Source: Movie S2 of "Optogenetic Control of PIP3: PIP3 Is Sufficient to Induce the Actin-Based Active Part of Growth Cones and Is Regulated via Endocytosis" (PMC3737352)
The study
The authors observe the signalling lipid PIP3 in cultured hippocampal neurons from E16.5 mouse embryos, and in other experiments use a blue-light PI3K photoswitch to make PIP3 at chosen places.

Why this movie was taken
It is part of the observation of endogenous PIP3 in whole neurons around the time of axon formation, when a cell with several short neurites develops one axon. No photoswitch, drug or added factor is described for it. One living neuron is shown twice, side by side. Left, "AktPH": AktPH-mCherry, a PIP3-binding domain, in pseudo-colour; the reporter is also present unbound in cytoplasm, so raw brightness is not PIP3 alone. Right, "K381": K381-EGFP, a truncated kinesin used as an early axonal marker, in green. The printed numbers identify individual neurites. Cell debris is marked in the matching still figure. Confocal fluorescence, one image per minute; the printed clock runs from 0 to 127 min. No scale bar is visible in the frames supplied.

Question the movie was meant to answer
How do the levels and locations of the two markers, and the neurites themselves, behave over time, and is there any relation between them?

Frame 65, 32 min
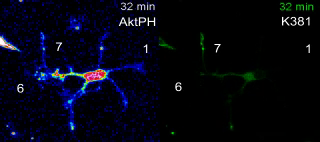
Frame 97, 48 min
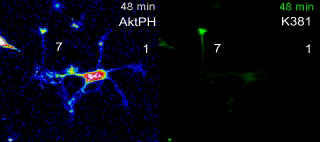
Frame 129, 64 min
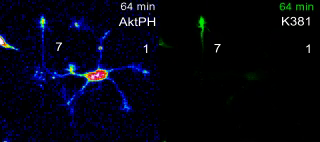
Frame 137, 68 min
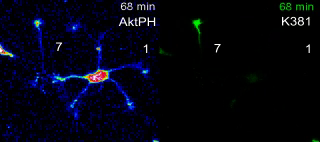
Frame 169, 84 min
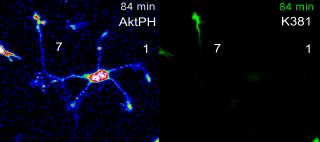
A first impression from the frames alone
One newborn branch drains nearly the whole cell of K381. Seen: K381 is spread over soma and several processes at 0 min; from 36 min it builds up in neurite 7, and by 65 min soma and siblings are almost dark, while the neighbouring cell stays visible. The sink is a branch that did not exist at the start. Known: constitutively active kinesin-1 motors prefer future axons and can switch between neurites. Inference: a winner-take-all step takes about half an hour and needs a change in tracks or retention, because AktPH stays distributed over many neurites.

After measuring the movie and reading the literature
New branch collects most of cell's motor marker
In one young neuron, a fluorescent kinesin motor fragment leaves the cell body and older processes and collects in a branch that first appears about 20 minutes into the recording; the paper already plots this build-up at the growth cones.

An unpolarised hippocampal neuron has several short processes, one of which becomes the axon. A truncated, always-active kinesin-1 marks that choice early. Its cause was not tested here: separating delivery from retention needs bleaching, and changed tracks need a microtubule marker. Conservation of the pool was checked and is not shown.

What is seen: K381 drains from soma and siblings into one process in 2 of 2 neurons filmed with this marker. That process is a newborn branch in only 1 of 2. In S2, neurite 6 first holds the largest share of tip signal. A patch appears at the branch site by 18-20 min and neurite 7 is a clear process by 22-24 min. It holds 72% of the cell's displayed K381 at 48-66 min and 87% at the end, while the soma is down to a quarter by 58-68 min. At the tips alone the takeover is faster, 20% to 83% between 24 and 44 min. In S3 an existing neurite rises from 2% to 88% by 35 min after floor subtraction. So a new branch is not needed, and neurite 7 itself sprouts from the previous leader.

Some measurements count against a simple reading. The neighbouring cell dips to 69% during the transfer, though it then recovers and the soma does not. The level total in S2 depends on an unknown display gamma and a nearly saturated tip. In S3 the displayed total jumps in one step. Siblings also shorten or fade before the branch exists. Redistribution remains the best explanation, because no rival both empties the soma and fills one tip.

The interpretation is partly supported. A winner-take-all transfer is seen; that it needs changed tracks or retention is inferred. AktPH staying spread does not prove this, since it is another reporter and also fell in the lower-left neurites. Later work shows that locally anchoring microtubules draws kinesin-1 from three neurites into one.

The paper already plots the event. Fig. 2C shows neurite 7 with about 90% of growth-cone K381 by 45 min and its legend gives the branching; Fig. 2A shows the soma darkening. Figures 3, 10, S1 and S2 do not show K381. Others describe active kinesin-1 cycling between neurites before concentrating in the axon.

What is left is the soma and shaft measurement. A possible order, siblings before soma, failed as a general claim: in S2 neurites 5 and 6 lead but neurite 4 falls with the soma. Raw unsaturated stacks with a volume marker would be needed.

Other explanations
1. Bleaching or focus loss of the soma (about 4% as main cause). For: neighbour dips about 30% at 58-68 min; AktPH soma hot pixels slip from 185 to 156. Against: neighbour recovers, tip brightens, AktPH soma persists. It may contribute to the slow late decline (apparent time constant about 73 min after 70 min, against 19 min over 40-66 min). 
2. Display autoscaling (about 2%). For: the S3 total jump. Against: the S2 neighbour does not dim for good. 
3. Shrinkage of siblings (contributor; about 3% as main cause). For: Fig. 2C shows neurite 4 shortening from about 70 to 50 um and neurite 6 no longer scored; lower-left AktPH falls. Against: the soma drops to 24%; in Fig. 2D neurite 1 changes little in length while its K381 vanishes. 
4. New synthesis feeding only neurite 7 (about 1%). It would not empty the soma. 
5. Handover from neurite 6 alone: rejected as sufficient. It held only about 3000 of the roughly 17000 display units that neurite 7 reaches, although it was the leading tip and the parent.

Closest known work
Nearest: PMC3737352 (source; passages and Fig. 2 opened). Same cell, takeover by the new branch already plotted at tips. Left as new: only the soma and shaft measurement. 
PMC4805541 (passages opened): CA-KIF5C(1-560) switches among neurites 'via the cell body' over many hours until most of the construct localises to the emerging axon. Same end state; slower, tied to actin waves; no newborn-branch measurement in the passages read. 
PMC9635826 (passages opened): active Kinesin-1 fluctuates among stage-2 neurites; local microtubule anchoring moves it from three neurites into one. Closest mechanism, but induced. 
PMC4893161 (passages opened): K560 oscillates and then settles in one neurite; cytosolic BFP does not follow during the oscillation. 
PMC3084731 (passages opened): transport model of single-axon selection that discusses conserved-pool competition in earlier models. 
Jacobson et al. 2006 is known only through citations in these papers. PMC13538037 was seen only as a search abstract.

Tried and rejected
'Siblings empty before the soma' as a general order: rejected, because neurite 4 in S2 falls with the soma. 
Conserved whole-cell total: not established (gamma test; S3 jump). 
Bleaching, focus and autoscaling as main causes: rejected from the neighbour's sum and brightest pixels. 
Phase correlation for drift returned about zero but is probably dominated by fixed labels, so it is not used. 
Repeated frames: each minute is held for about two frames, and no consecutive minutes were identical. 
K381 leaving neurite 7 later: not seen by 127 min. 
The late rise in the 'right' region is the attached bright particle near neurite 3, not K381 transport.

